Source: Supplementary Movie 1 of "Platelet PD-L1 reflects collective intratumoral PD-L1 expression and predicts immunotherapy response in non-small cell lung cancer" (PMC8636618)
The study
The authors ask how human blood platelets and non-small cell lung cancer cells interact, and whether the immune checkpoint protein PD-L1 on platelets is related to the tumor. They use co-cultures of cancer cell lines with platelets, and patient samples.

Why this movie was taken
It is the wide-field live view of cultured A549 human lung cancer cells with human platelets; a second movie is a close-up. Platelets were added to the medium directly before imaging (platelet-tumor cell ratio given as 1:1000). It is a single grey panel of label-free phase-contrast microscopy (40x/0.95 objective, adaptive focus control), so no marker or colour reports a molecule. The large spread cells are the A549 cells; platelets are much smaller. The frames carry no labels, clock or scale bar. Frames were taken every 30 s; the stated total observation time is 41 min, which fits the 84 frames. The scale is not known.

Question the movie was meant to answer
How do platelets and tumor cells behave when they are together, and what is the nature and duration of any contacts between them?

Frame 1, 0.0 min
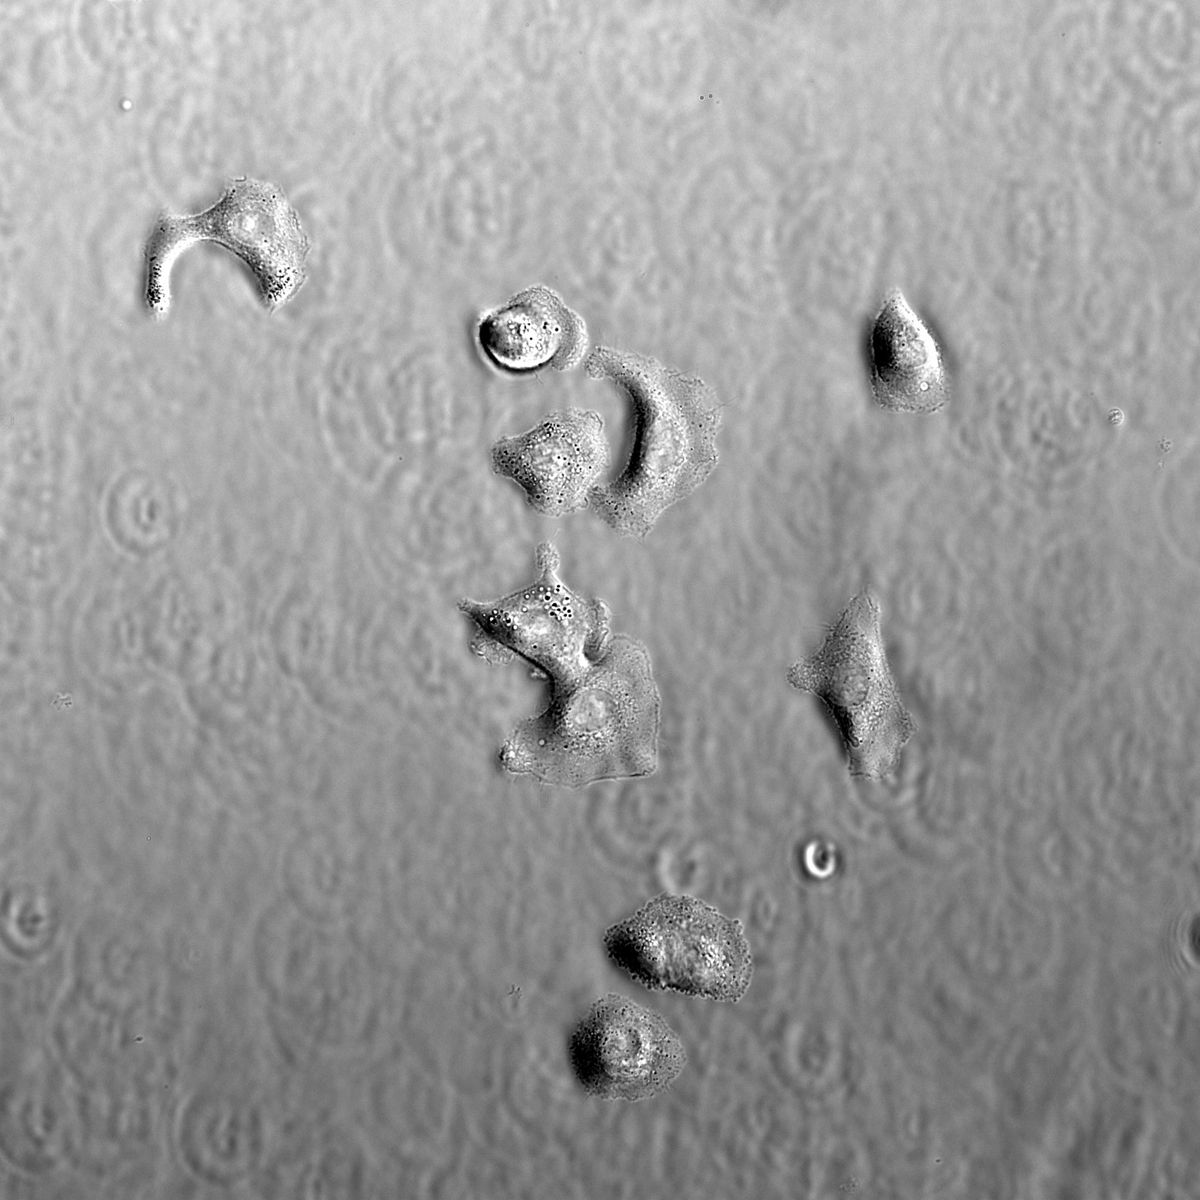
A549 cells, a human lung adenocarcinoma line, adhere to the dish and crawl: actin polymerisation pushes a thin lamella forward, integrin adhesions grip the substrate, and myosin contraction hauls in the rear. Here they sit sparsely, about ten single cells or small groups, and most look polarised for migration. Two are crescents with a broad, ruffled convex margin and a smooth concave side, which suggests a protruding front and a tensed rear. Another cell is rounded and thick with only a small lamella, so it may be poorly spread, detaching or near division. Many cells hold round droplets or vacuoles around the nucleus, possibly lipid or lamellar-body-like stores.

Platelets are anucleate fragments a few micrometres across. In other work, they change shape, adhere through integrins and P-selectin, and release granules when activated, and tumor cells can trigger this. The experiment asks whether platelets just added touch these cells, and whether contacts are brief or lasting.

At this moment the platelets have barely engaged. A few tiny bodies lie on bare substrate, probably platelets or debris, and none can be confidently identified on an A549 cell. Some blurred rings may be platelets still sinking, though optical dirt looks similar. Without markers, neither activation nor PD-L1 can be read.

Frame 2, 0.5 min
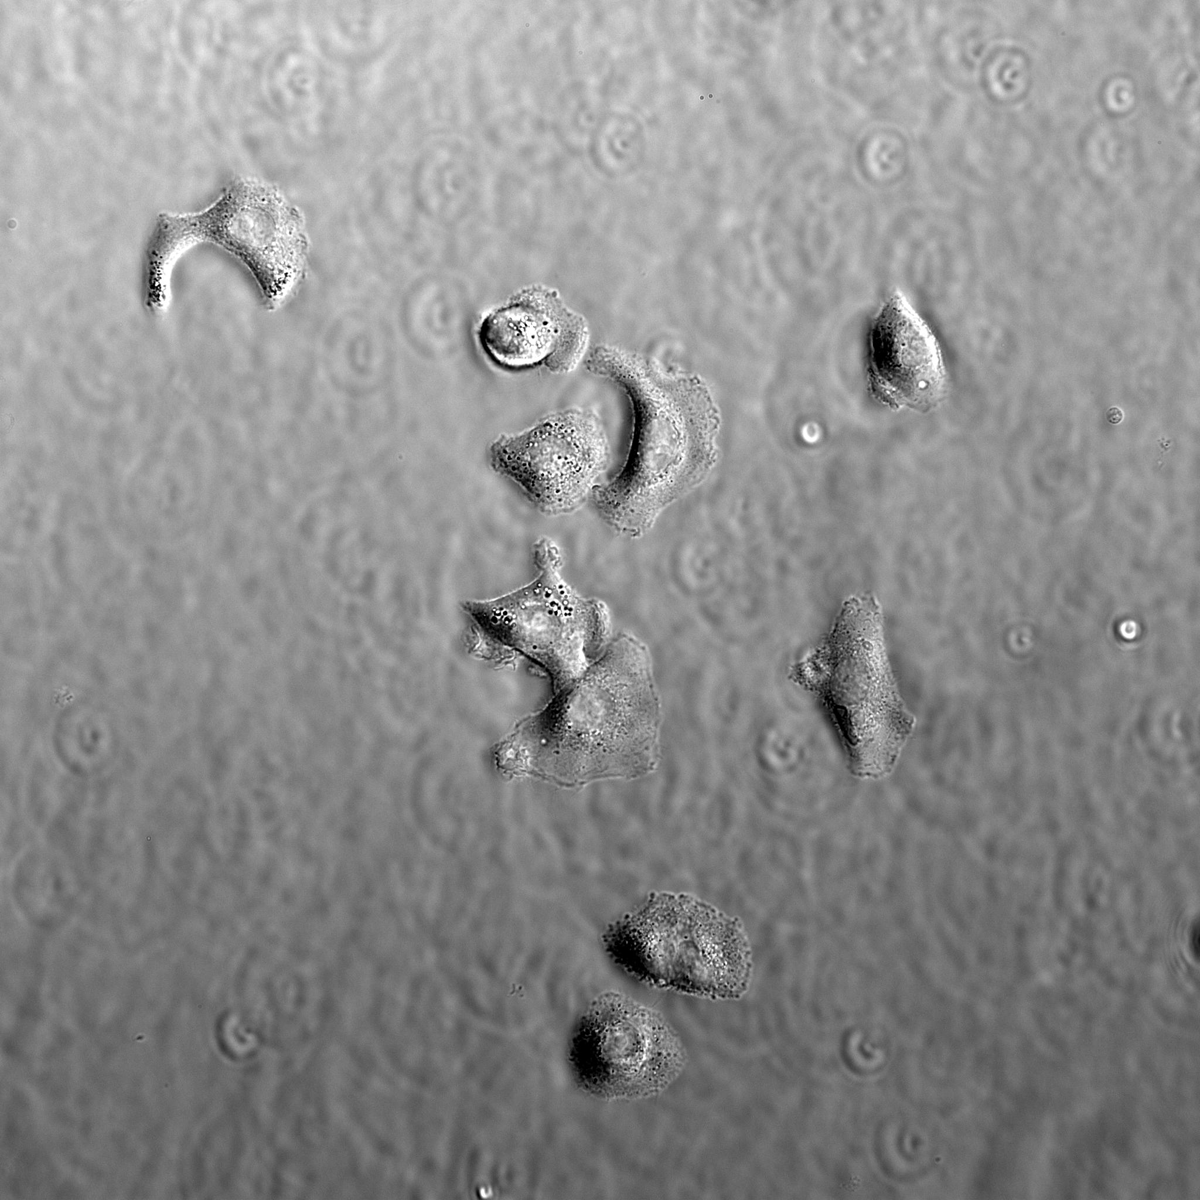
The platelets are probably still in suspension, carried by convection and settling, and have not yet engaged the tumor cells. Within 30 s nearly all the blurred rings have changed place. The bright refractile body between the lower cells is gone, and others have appeared over bare substrate, so individual bodies cannot be matched between frames. This corrects my earlier doubt: most rings are moving bodies, not optical dirt, and many are probably platelets. One lies over the outer edge of the central crescent cell but is out of focus, so it is more likely passing above it than adhering. A small body on the bare dish to the right has stayed put and has probably settled.

The A549 cells keep their outlines and positions, as expected for slow crawling. Folds now show on the spindle cell's side lobe and on several margins, consistent with actin-driven ruffling, although a slight focus shift toward the upper cell surface could also reveal them.

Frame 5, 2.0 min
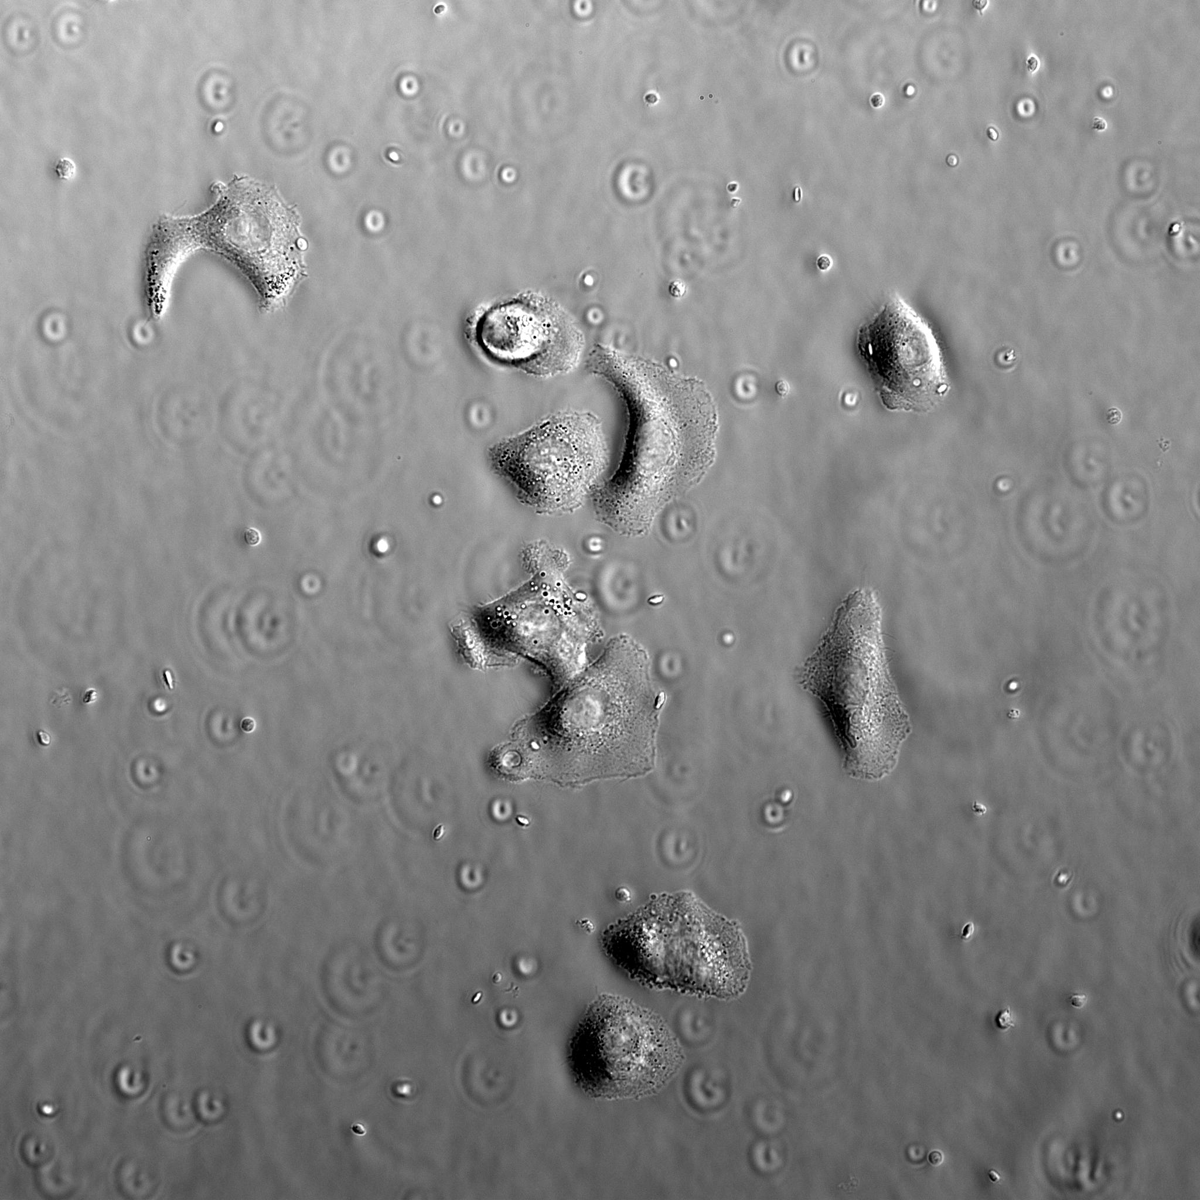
The platelets are now sedimenting onto the dish and meeting the tumor cells, by settling rather than any visible attraction, since they land across bare substrate as well as beside A549 cells. Sharp small bodies rise from a handful to dozens, mostly after 1.5 min. Many are smooth ovals or narrow rods, as expected of discoid platelets seen at different tilts; most show no obvious filopodia, so there is little sign yet of activation.

First candidate contacts appear at the margins of both crescents, the lower cell of the touching pair, and the upper right cell. On the last, a rod-shaped body persists from 1.5 to 2.0 min, so it may be held there; the others could be chance overlap.

The A549 cells barely translocate but remodel their edges: the spindle cell's folded side lobe flattens into a lamella, and the branched cell's terminal knob broadens. A ring at the lower cell's tip could be a closing ruffle or macropinosome. These ruffles predate the contacts, so platelets need not have caused them.

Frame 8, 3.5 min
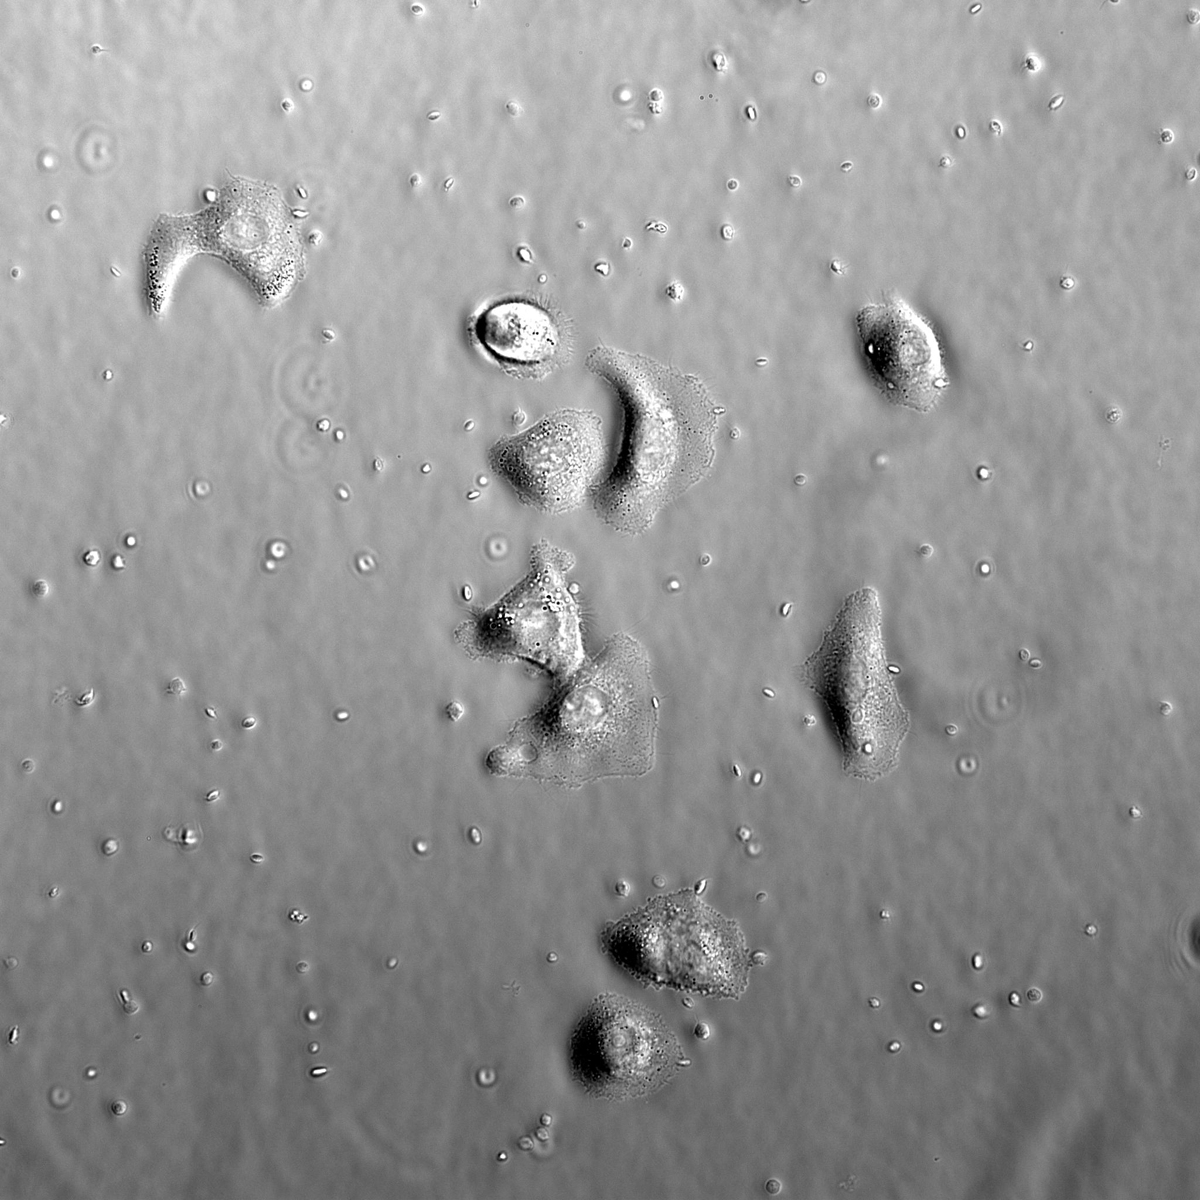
Most platelets have now settled, and their contacts with the A549 cells look mainly brief. The blurred rings have almost gone, while well over a hundred sharp bodies, many still discoid, lie across the dish with no clear enrichment around the tumor cells. Two bodies on the central crescent's lamella at 2.5 min were gone 30 s later, and another now touches its edge. Since many bodies on bare dish also shift between frames, most are probably not yet firmly adhered. Possible longer contacts are one on the spindle cell's lower body, present since 3.0 min, and those on the upper right cell, although replacement by another platelet cannot be excluded.

Two tumor cells are pulling in their edges. The thick rounded cell and the branched cell's right flank lose lamella after 2.5 min, leaving fine radial threads, probably retraction fibres still anchored by old adhesions as actomyosin contracts. Platelets have been near the branched cell's flank, but ordinary protrusion–retraction cycling would explain this equally well.

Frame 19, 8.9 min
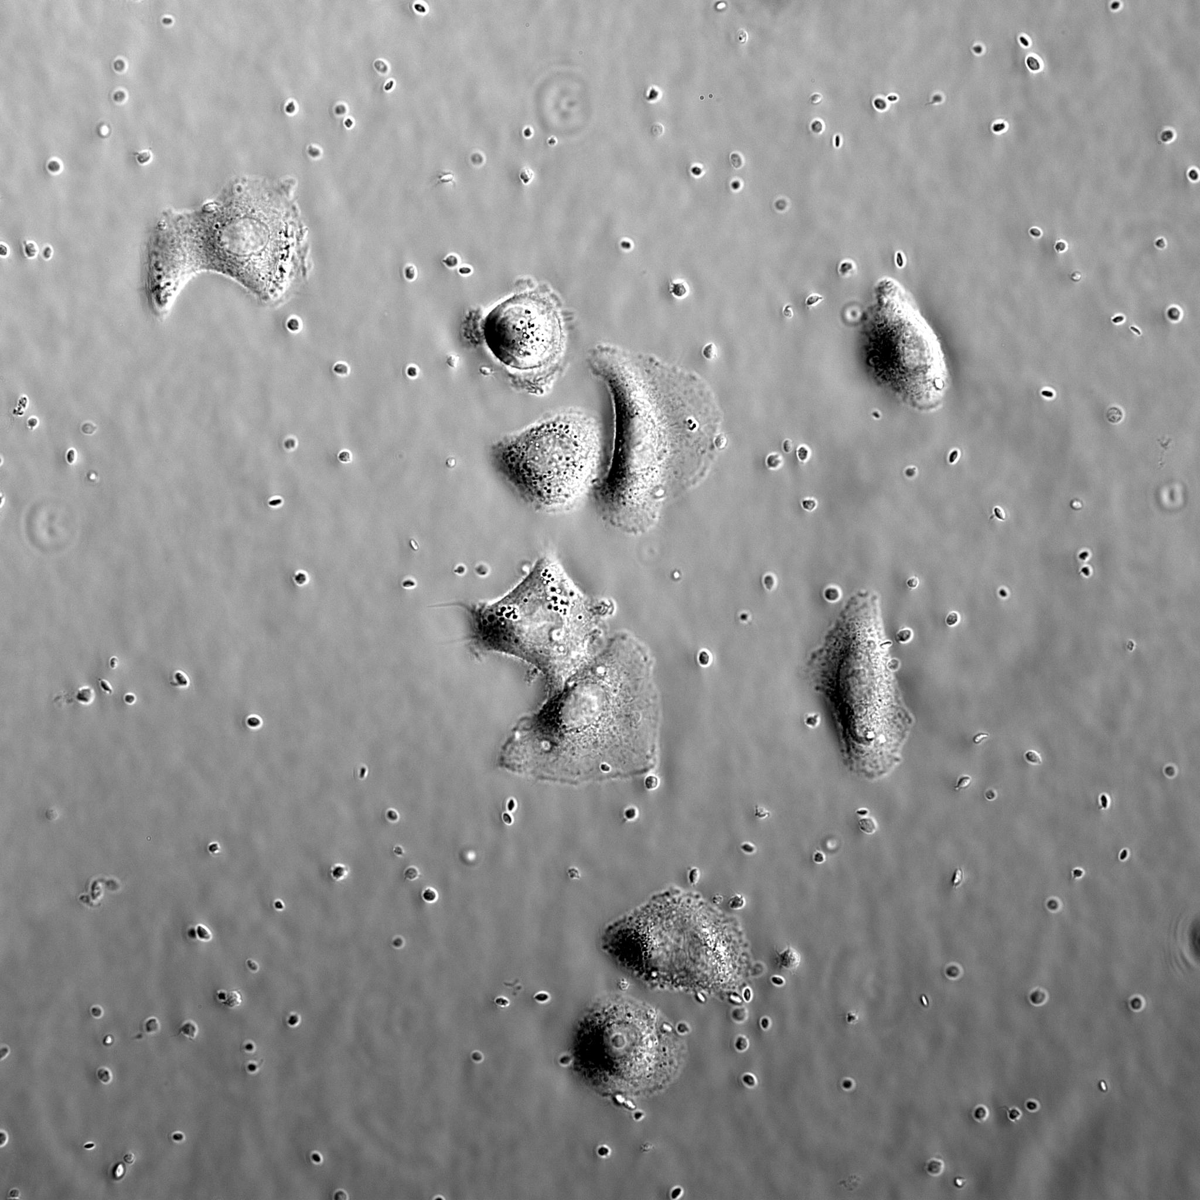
Most platelets still contact the A549 cells only in passing, but a few are now being held. Each held body appeared within one 30 s interval, which fits an arriving platelet better than a slowly forming vacuole. The upper right cell keeps both bodies it gained at 1.5 and 2.0 min, and the spindle cell keeps the one on its lower body. The body touching the central crescent's edge at 3.5 min stays on its lamella and creeps inward by about two platelet lengths, and the branched cell's lower partner keeps a tumbling rod on its right lamella from 4.4 min. On bare dish, only about ten of nearly 190 bodies keep their places, so firm adhesion there is rare. Some look pointed, perhaps early shape change; their darker centres reflect focus, since the A549 droplets darkened too.

The branched cell is repolarising: its right flank, earlier retracting, pushes out ruffled lobes from about 5.4 min, while its left and upper tips shrink, the left one leaving retraction fibres. The rounded cell regrows ruffled lobes around its rim, which argues against detachment or mitotic rounding. Nothing ties this to platelets. The lower partner's folded tip flattens, and its ring moves inward and shrinks, as a maturing macropinosome would.

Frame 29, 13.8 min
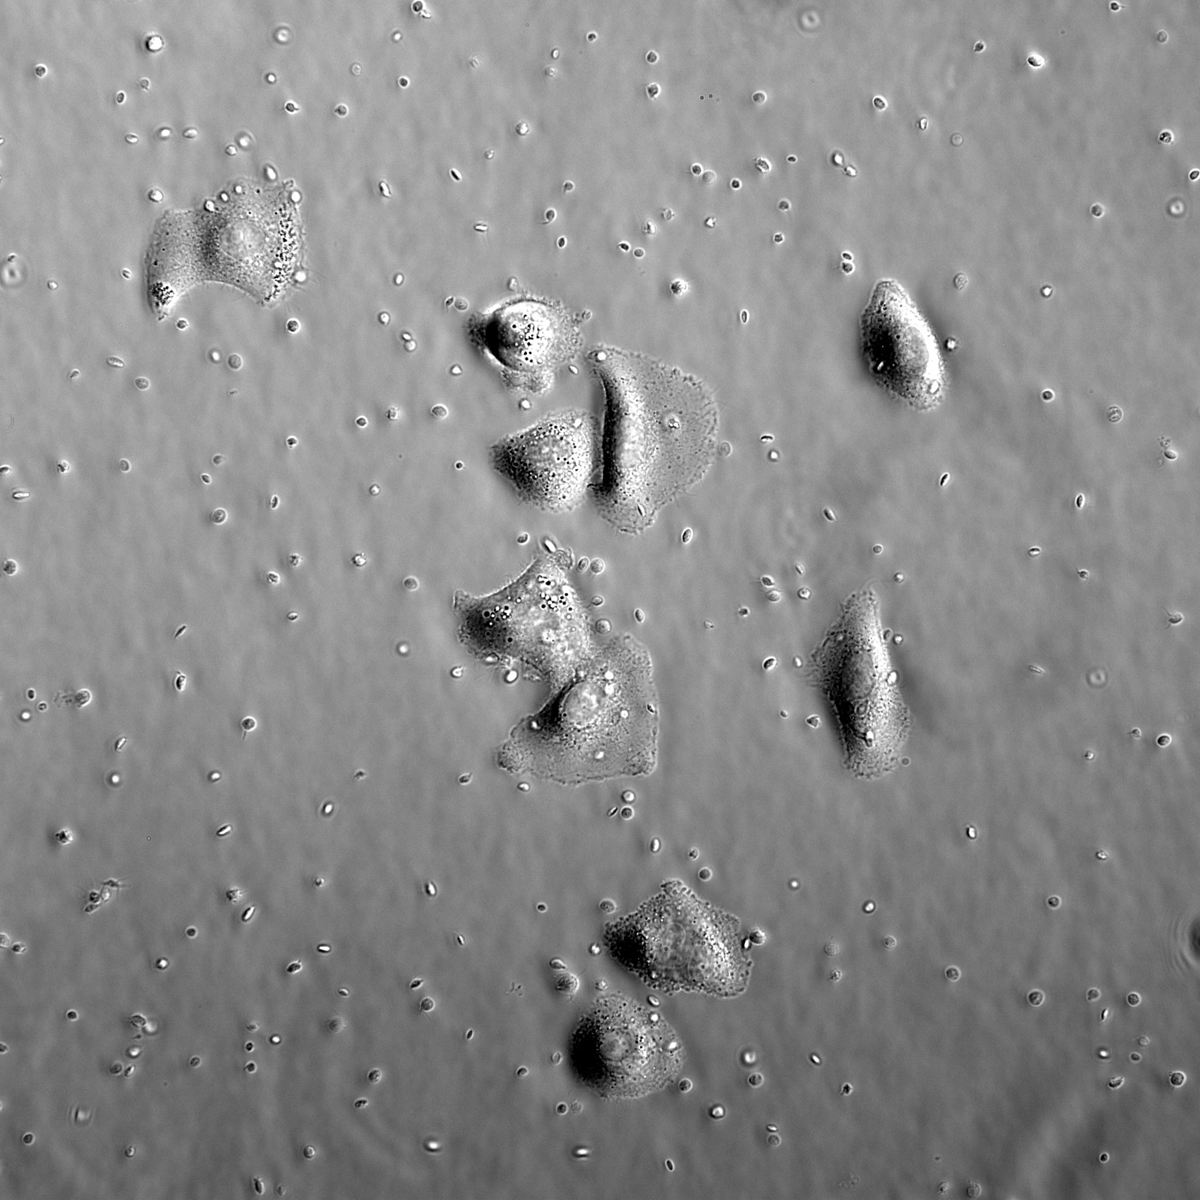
Most platelets still touch the A549 cells only temporarily, while a growing minority are being held. The small group beside the lower pair at 8.9 min has dispersed, whereas others gather around the branched cell's upper right flank from about 11.4 min; some keep changing place, so this could be weak tethering or local drift. Firmer contacts persist on the spindle cell, the upper right cell and the branched cell's lower partner, which now carries about five bodies over its lamella and beside its nucleus. A rod also stays on the central crescent's lower lamella from about 12 min. The crescent's first body pauses until about 11.4 min, then moves steadily towards the cell body. Beads bound to a fibroblast lamellipodium ride inward with the actin at the same speed (PMC5299216), so retrograde flow is probably dragging a surface-bound platelet. On bare dish about twenty-five of some 225 bodies have kept their places, so adhesion is not tumor-specific.

The branched cell switches direction again: its left tip, earlier retracting, ruffles and broadens, while the right flank loses its lobe. The rounded cell extends its right margin as its left knob shrinks. The left crescent has filled most of its concave side with advancing lamella. Remodelling began before these contacts, so platelets need not drive it.

